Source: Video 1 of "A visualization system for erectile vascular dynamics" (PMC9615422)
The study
The authors inject patent blue dye into the penis of adult mice (mostly ICR strain), cut out the corpus cavernosum as an explant under 1 mm thick, hold it in Matrigel in salt solution, and film it under a stereomicroscope while adding vasoactive drugs.

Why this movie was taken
To image the explant directly during drug treatment. It is a single greyscale view, probably from a non-castrated mouse. The dye strongly marks the blood spaces (sinusoids); adjacent collagen fibres are less marked. The general protocol adds phenylephrine after 5 min, then sodium nitroprusside, acetylcholine and prostaglandin E1 5 min later, then phenylephrine plus endothelin-1 10 min after that. Whether this movie covers all steps is not stated. Images were taken every 10 s; no clock or drug labels are visible in the two frames seen. The scale bar is unlabelled (100 µm in similar figure stills).

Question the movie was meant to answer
Do the explant and its internal spaces change shape or size during drug treatment, and where?

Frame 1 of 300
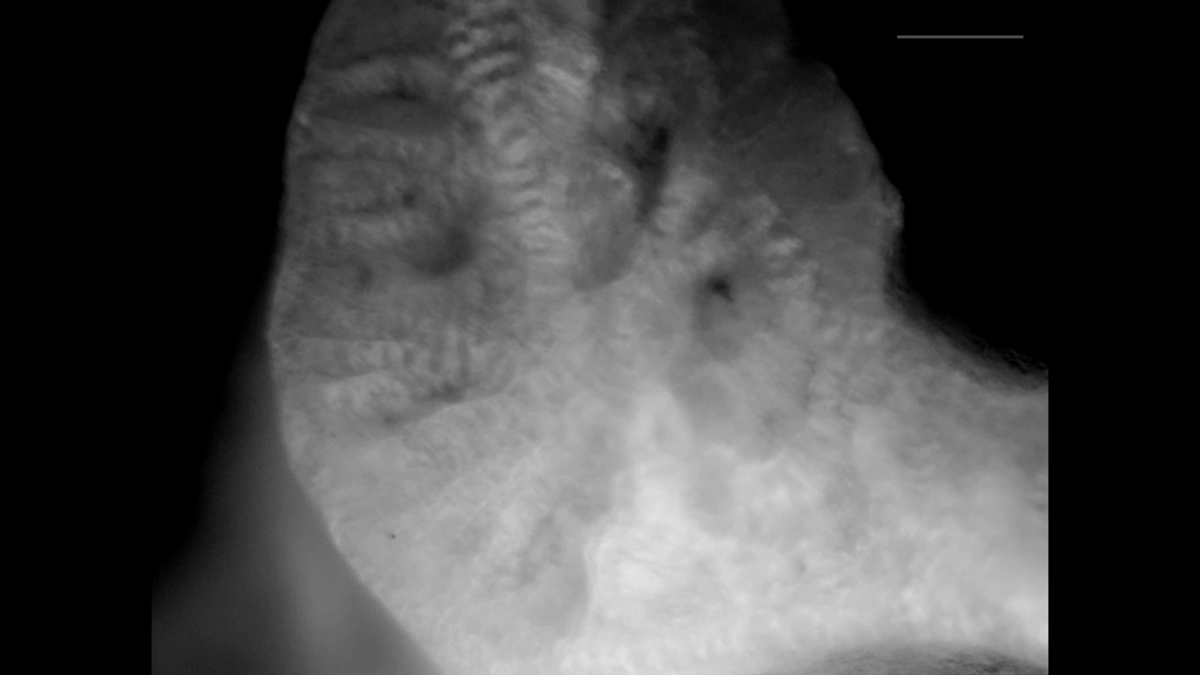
The corpus cavernosum is the erectile tissue of the penis, a sponge of endothelium-lined blood spaces (sinusoids) separated by trabeculae of smooth muscle, fibroblasts and collagen, and enclosed by a stiff collagen coat, the tunica albuginea. In the living animal, sympathetic noradrenaline and endothelin keep the smooth muscle contracted and the sinusoids small. During erection, nitric oxide raises cGMP and prostaglandin E1 raises cAMP, so the muscle relaxes and arterial blood fills the spaces. This explant has no blood pressure, so any change should come from muscle tone and elastic recoil. Phenylephrine tests contraction through α1-adrenoceptors, the dilators test relaxation, and endothelin tests renewed contraction.

The tissue's starting tone is unknown. It may be undrugged, with whatever tone survived dissection, or already precontracted if the film starts after the protocol's first phenylephrine. Several dark pockets lie within the paler trabecular tissue, and are probably sinusoids or vessels, though one frame cannot separate absorbing dye from empty, shadowed openings. Beside them, regular cross-banding looks like crimped collagen bundles, which suggests that the matrix is slack rather than stretched and has room to lengthen. The smooth, convex margin is probably the tunica or its inner face. That margin and the pockets are the reference for judging whether the whole explant, its internal spaces, or both change size.

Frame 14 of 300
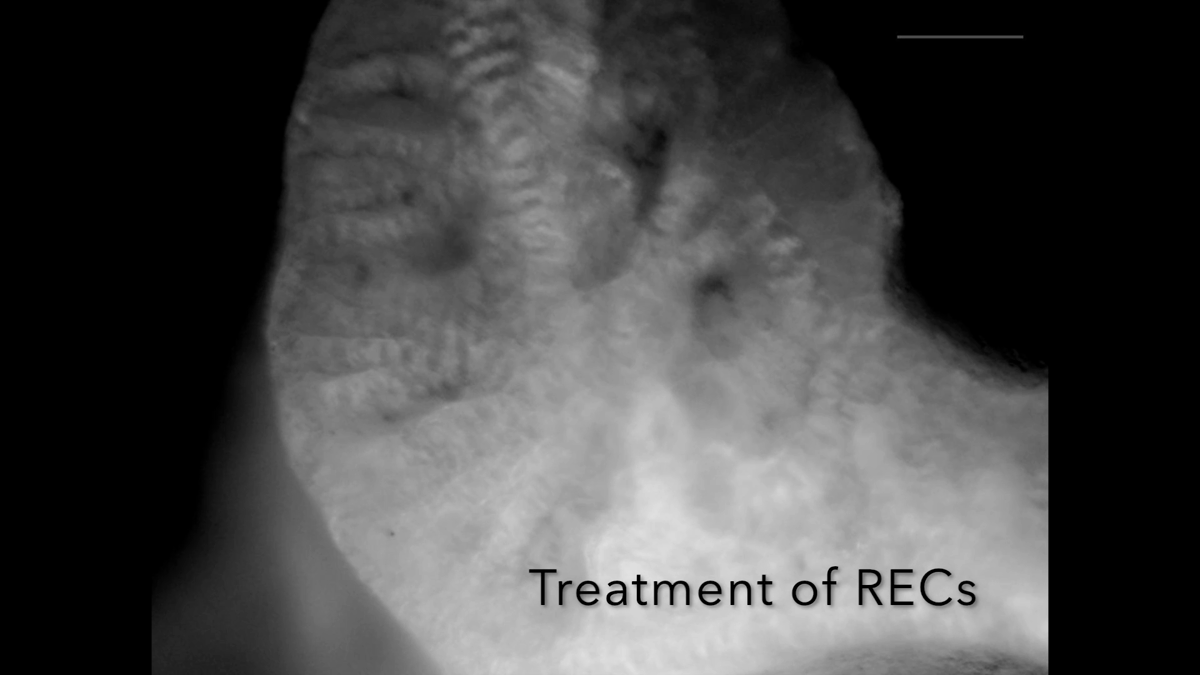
The trabecular smooth muscle has produced no clear contraction or relaxation so far. The convex margin, the cross-banded collagen and the spacing between the main dark pockets stay nearly the same, with shifts of only a few pixels and a width change of about 0.2%. The core of the small pocket near the centre pales somewhat but keeps its outline, while its surroundings barely move. That could be a slight change in the lumen's depth, but a small tilt or focus drift in a thick explant would look the same, so it is not evidence that a sinusoid has opened.

A caption, "Treatment of RECs", fades in. It does not expand the abbreviation or name a drug, and it may be a title rather than the moment of addition. If this is still the baseline, the stillness suggests steady resting tone without strong spontaneous contractions. If a drug has been added, diffusion through the Matrigel and tissue, followed by receptor signalling, could still be delaying a response.

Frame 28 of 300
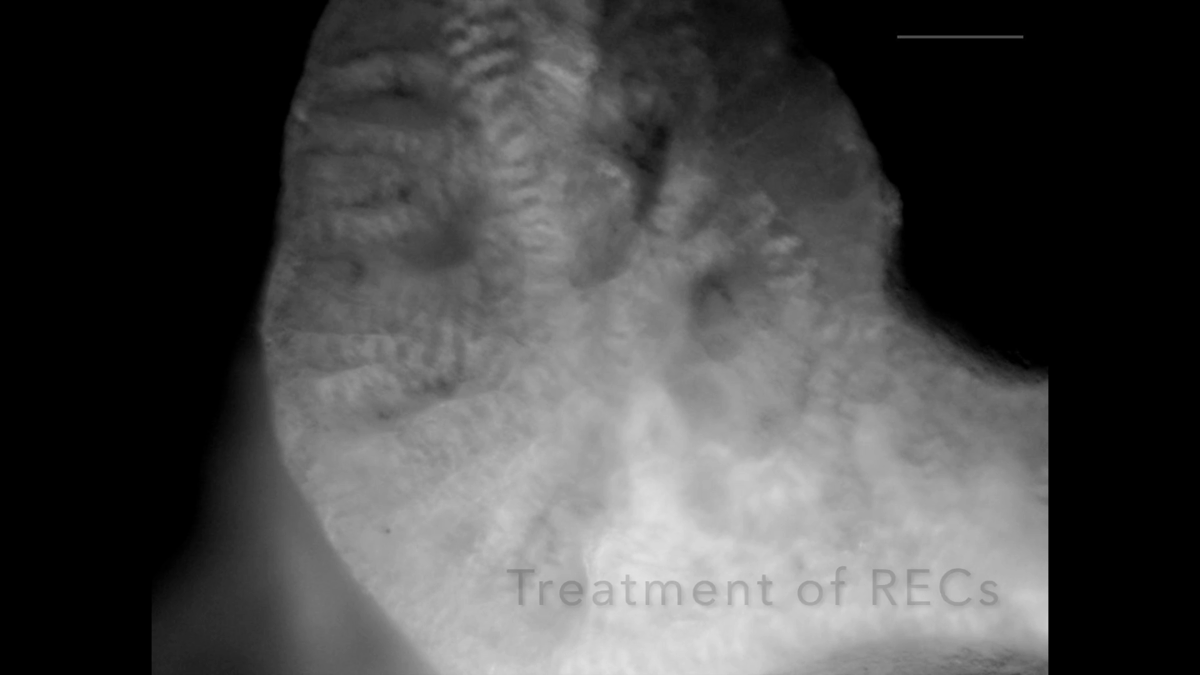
The explant still shows no strong contraction or relaxation, but its convex side has begun to creep outward. That margin moves by only a few pixels, about 1% of the tissue's width, and the nearby pockets and a small dark speck shift the same way by a similar or smaller amount. The central cleft and opposite margin stay almost in place, so the tissue between them seems to lengthen slightly rather than the whole explant drifting.

The direction argues against a strong whole-tissue contraction. A slight loss of resting muscle tone could let the elastic matrix spread, but swelling or slow settling in the Matrigel would look similar. The collagen folds remain crimped, so the matrix still has slack. The small central pocket continues to lose its dark core while its surroundings keep their shape, so it still does not clearly report a change in sinusoid size. The caption fades out without naming a drug, so this movement cannot be assigned to one.

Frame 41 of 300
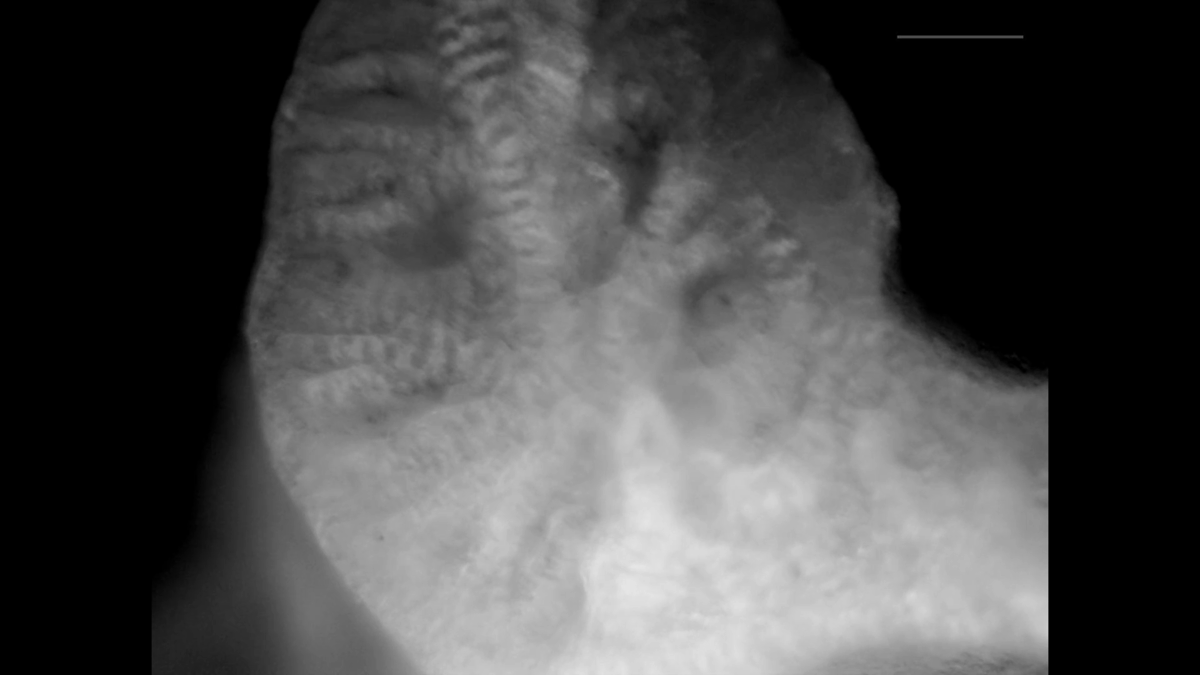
The explant keeps spreading, now more clearly, which fits trabecular smooth muscle gradually losing tone so that the elastic matrix lengthens. The convex margin advances steadily by another 2% or so of the tissue's width. The large pocket moves between half and two-thirds as far, the central cleft about half as far, and the opposite margin hardly at all. This graded movement means the tissue between them is stretching, so whole-sample drift cannot explain it. The central cleft now joins the movement, so the lengthening is not confined to the convex side.

The large pocket widens toward the convex margin, its dark outline covering roughly a fifth more area, the first sign that an internal space is enlarging with the tissue. In the small central pocket the dark core separates into a dark arch and a small inner spot, as if its walls were drawing apart, although a change of depth could look similar. Collagen remains crimped, so the fibres are probably not yet taut. The smooth, slow pace fits relaxation spreading as a dilator diffuses in, but the caption named no drug, and swelling remains possible. Reversal by a constrictor would favour muscle.

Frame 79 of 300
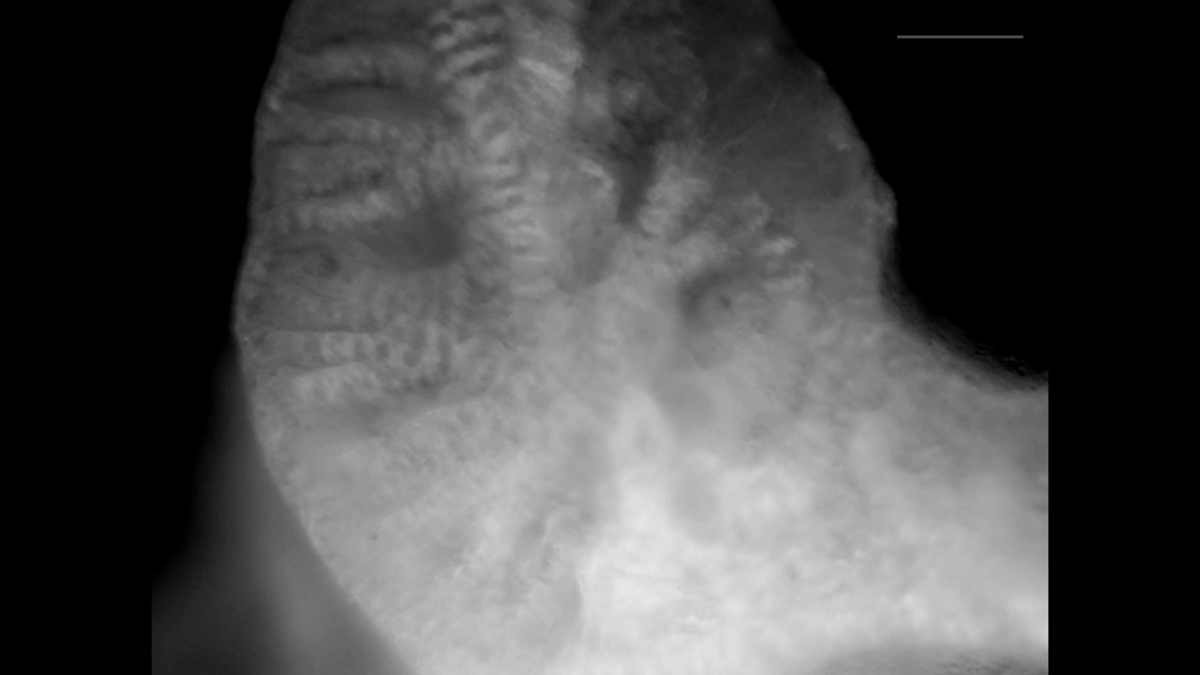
The explant is still lengthening, but more slowly, as expected if the trabecular muscle has lost much of its tone and the elastic matrix is nearing a new resting length. The convex margin gains about 2% of tissue width, roughly what it gained before, but over nearly three times as many frames, with most of the advance early in this interval.

The spread now runs both ways. Besides widening, the convex rim lengthens along the explant, with the distance from the lens-shaped space's outer end to the apex growing by 3–4%. Stretch across the width is uneven. The dark spot near the large pocket moves as far as the margin, but the pocket's inner side moves only about a third as far, the central cleft likewise, and the opposite margin least. The outermost rim is therefore carried along, while the band that holds the large pocket takes most of the stretch. The lens-shaped space lengthens by about a tenth in the stretch direction and the large pocket by a little more, so internal spaces are probably deforming with their trabeculae rather than filling, since no blood pressure drives them.

Collagen stays visibly crimped, so taut fibres are unlikely to be what slows the spread. Dilator-driven relaxation nearing completion fits, but so do swelling or settling toward equilibrium. No constrictor-like recoil appears.

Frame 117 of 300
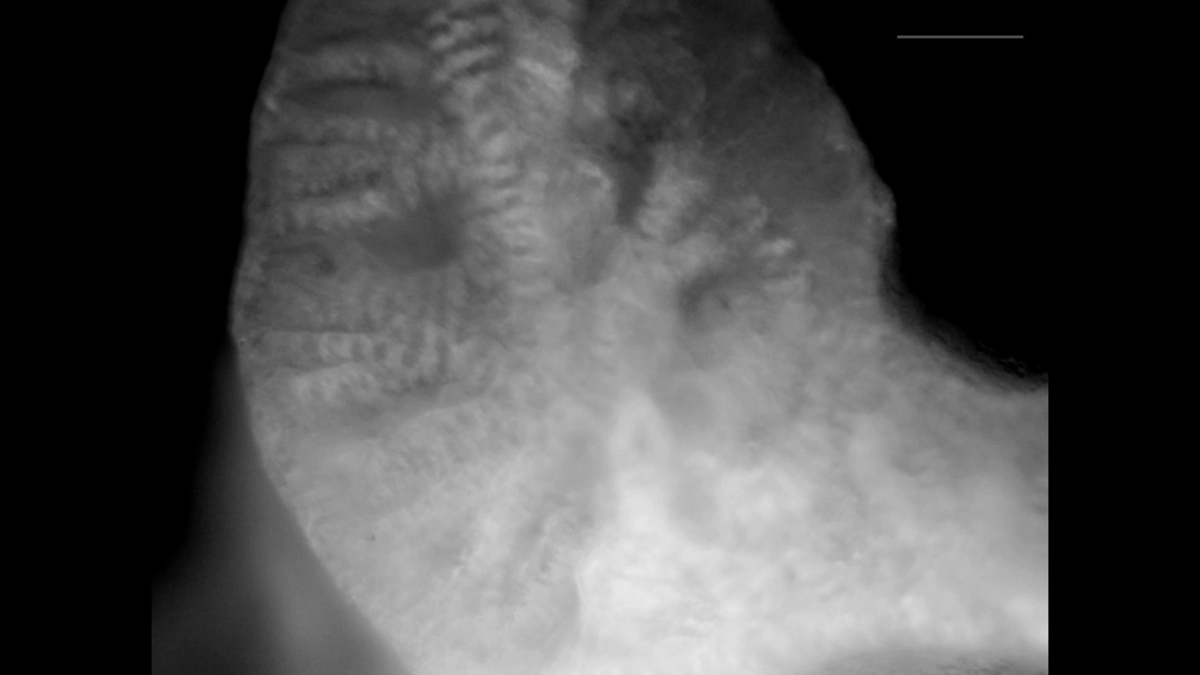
The trabecular muscle is close to a steady state: the explant's lengthening has nearly stopped, with no recoil that would signal renewed contraction. The convex margin gains only about another 0.5% of tissue width and net widening is about 0.3%, while the convex rim still lengthens by about 1% along the explant. The advance is gradual.

The remaining strain is small and local. The opposite side barely moves, and the little stretch that is left again lies in the band holding the large pocket rather than in the outermost rim, so the tissue around the spaces is probably the last to settle. The large pocket keeps its size, and the lens-shaped space extends at most slightly, so no sinusoid opens further. Collagen remains crimped.

This plateau fits lost muscle tone, swelling or settling alike. A swollen or settled explant should keep this shape when a constrictor arrives, whereas relaxed muscle should pull back.

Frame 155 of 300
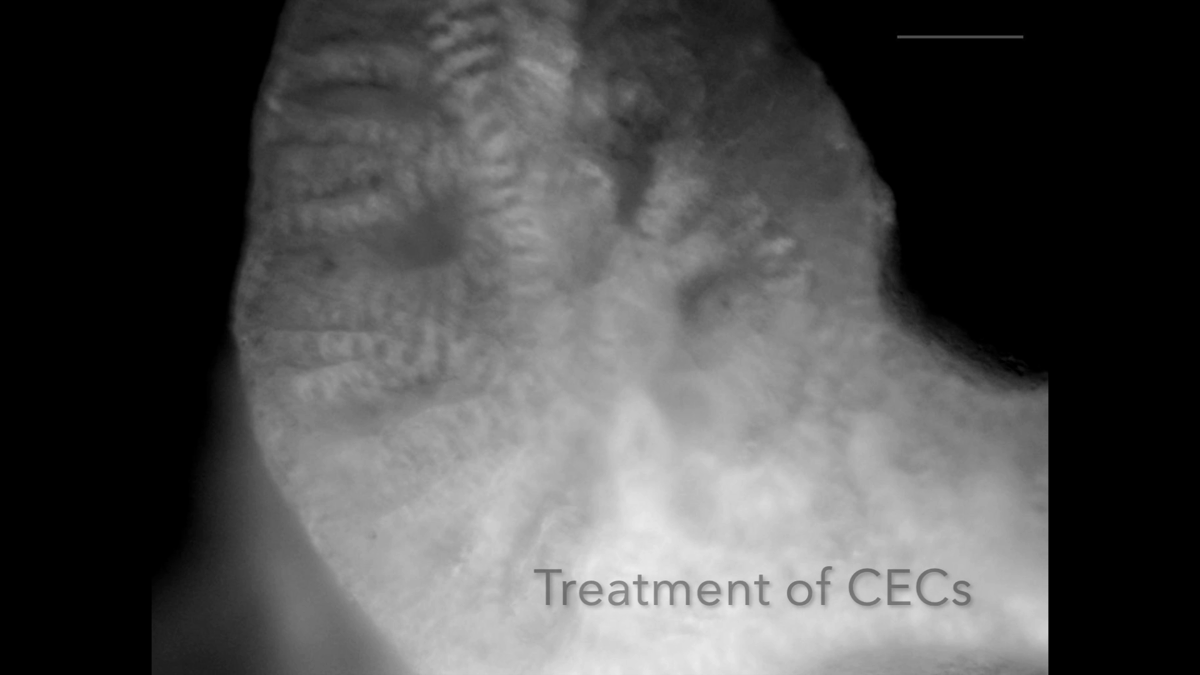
The trabecular muscle and matrix have settled at their longer resting length. The convex margin, large pocket, central cleft and opposite margin hold almost still through most of the interval, with width changing by no more than about 0.1%.

Late on, as a "Treatment of CECs" caption appears, the tissue probably begins to contract. The convex rim draws in by about 0.3–0.5% of tissue width and shortens by almost 1% along its length, while the core and opposite margin stay put, so this is a local pull rather than drift. The dark spot near the large pocket moves a little further than the margin, and the pocket's tail on the convex side pales and retreats. The step is small, and added fluid or a slight depth change could contribute.

Paired with the earlier "RECs", the caption probably marks a switch from relaxing to contracting agents. At one image per 10 s, with each image held for two or three frames, the two captions are close to 10 min apart, the protocol's gap between the dilators and phenylephrine plus endothelin-1, though neither abbreviation is spelled out. Larger inward recoil now would favour muscle over swelling.

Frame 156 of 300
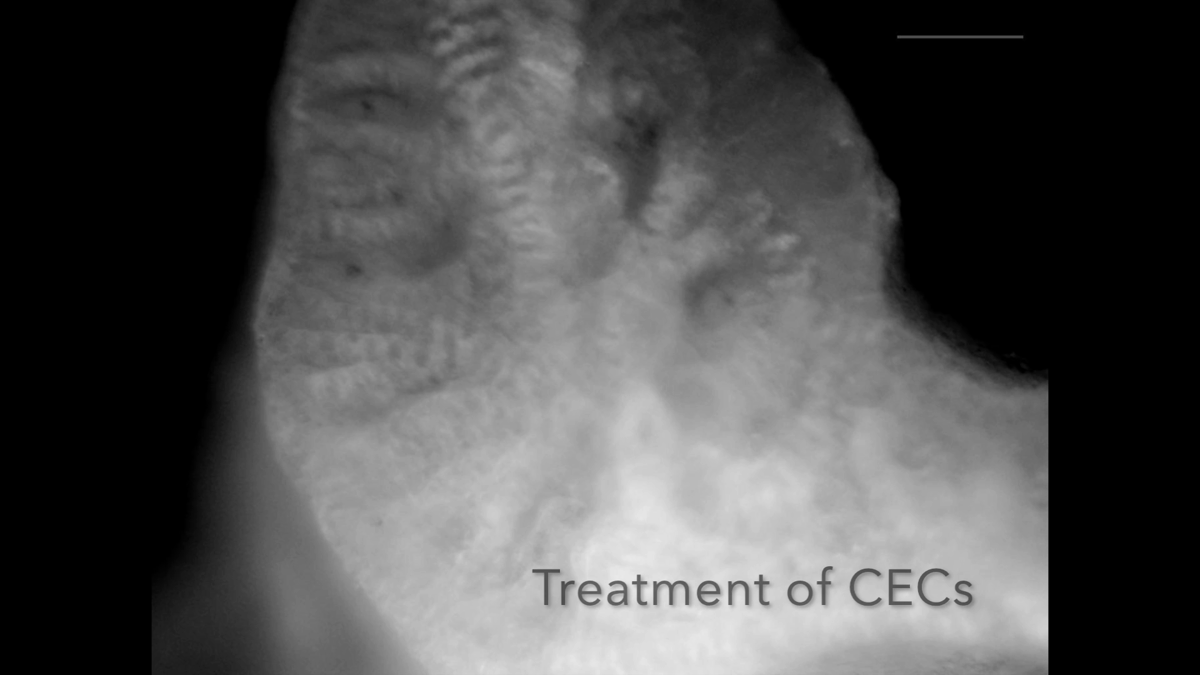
The trabecular smooth muscle is probably contracting, pulling the explant back across its width and along its convex rim. The convex margin jumps inward by about 3% of tissue width, and more beside the lens-shaped space. The inner side of the large pocket and the central cleft move far less, and the opposite margin shifts under 1% the same way. After allowing for that shared shift, the tissue shortens by about 2.4% across, undoing roughly half of the earlier spread. The convex rim shortens more along its length, by about 5%, as the lens-shaped space and the apex draw toward each other. A rigid slide cannot do that.

The reversal under the second caption favours a constrictor such as phenylephrine plus endothelin-1, acting through receptor-driven calcium rise and myosin activation, and it weakens simple swelling as the cause of the earlier spread. This is one step between 10 s images, so a jolt from adding fluid could be included.

The large pocket's dark outline loses about a third of its area, mainly on its convex side, and small dark spots emerge nearby. The fine texture of the tissue is about as sharp as before, so defocus alone is a poor explanation and the space is probably being narrowed, though a change in its depth may add to the effect.

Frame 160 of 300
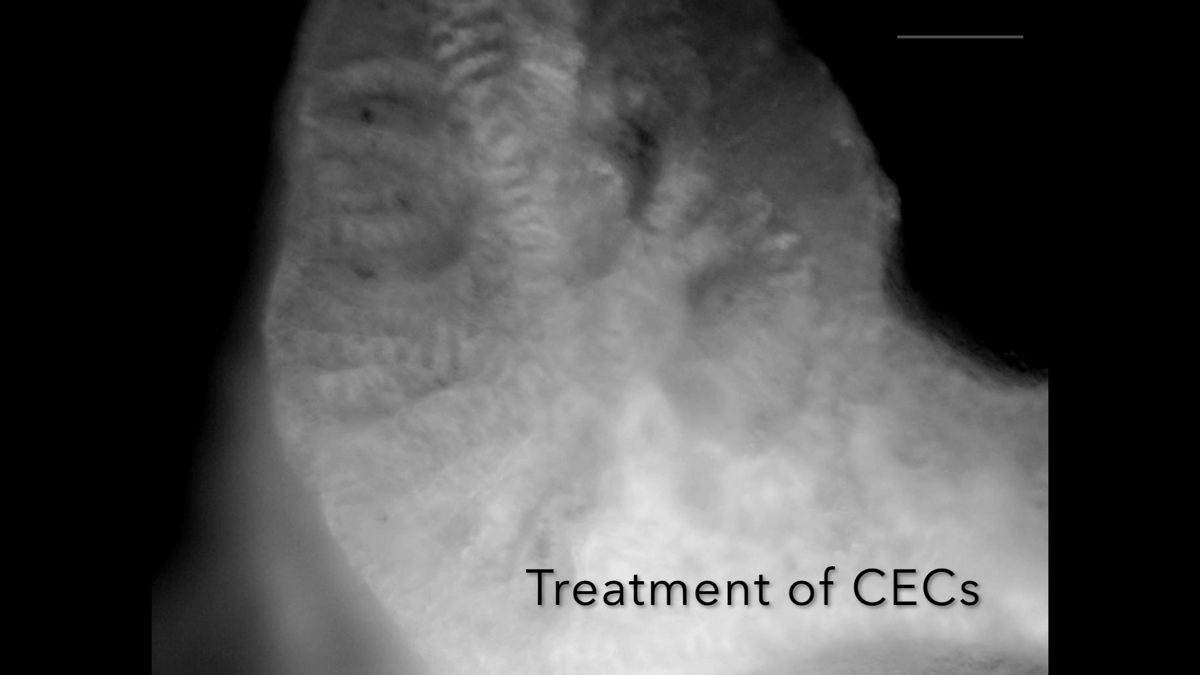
The trabecular muscle keeps contracting, and the outer tissue shortens toward a core that now barely moves. The convex margin comes inward by another 1.5–2% of tissue width, and the rim shortens by about 2% along the explant as the end near the lens-shaped space moves toward the apex. Small dark spots between the margin and the large pocket follow, while the pocket's inner side, the central cleft and the opposite margin stay nearly in place. A second inward step makes a one-off jolt less likely and supports a constrictor response.

The lens-shaped space shortens by about a tenth at its outer end, so its walls are probably drawn together with the rim, and the large pocket's dark outline shrinks by about another fifth. The dark spots look sharper, perhaps because contraction brings a different depth into focus, so the spaces are narrowing but full closure is not shown.

The tissue stands still, then moves in one step, because each 10 s image is held for two or three frames.

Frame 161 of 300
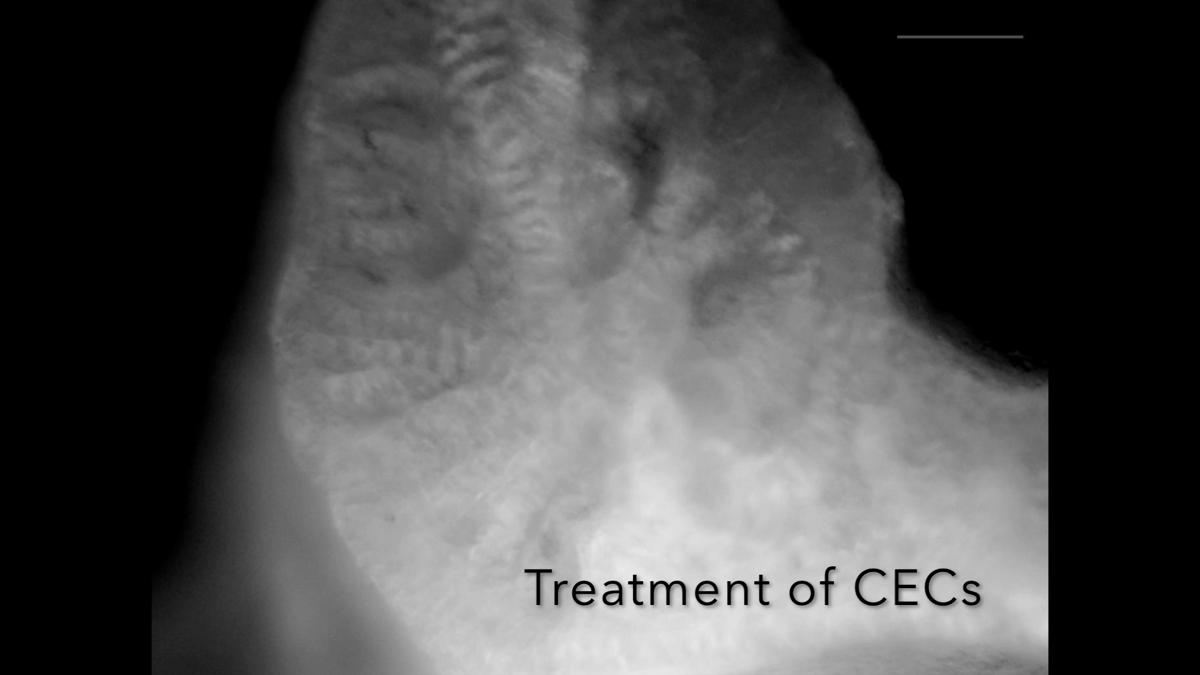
The trabecular muscle keeps shortening, and the outer tissue now buckles as it is drawn in. The convex margin comes inward by a little over 1% of tissue width. The opposite margin shifts about half as far in the same direction, so part of this step is whole-sample movement and the net shortening is under 1% across. Along the convex rim it is larger, about 1.5%. Within about 30 s the contraction has returned the explant to its starting width.

The clearest change is in shape. The lens-shaped space near the margin bends into an arch and loses nearly a fifth of its length, and the dark spot inside it becomes a thin, kinked slit at its lower edge, displaced along the explant's length much more than its neighbours. A second spot nearer the apex also stretches into an oblique slit. Small spaces or folds are probably being squeezed flat as their trabeculae shorten, though contraction could also bring a different depth into view. The large pocket's dark outline shrinks by another quarter or so, so narrowing is not confined to the small spaces, but it stays visible. Another inward step under the "CECs" caption continues to favour an active constrictor response.

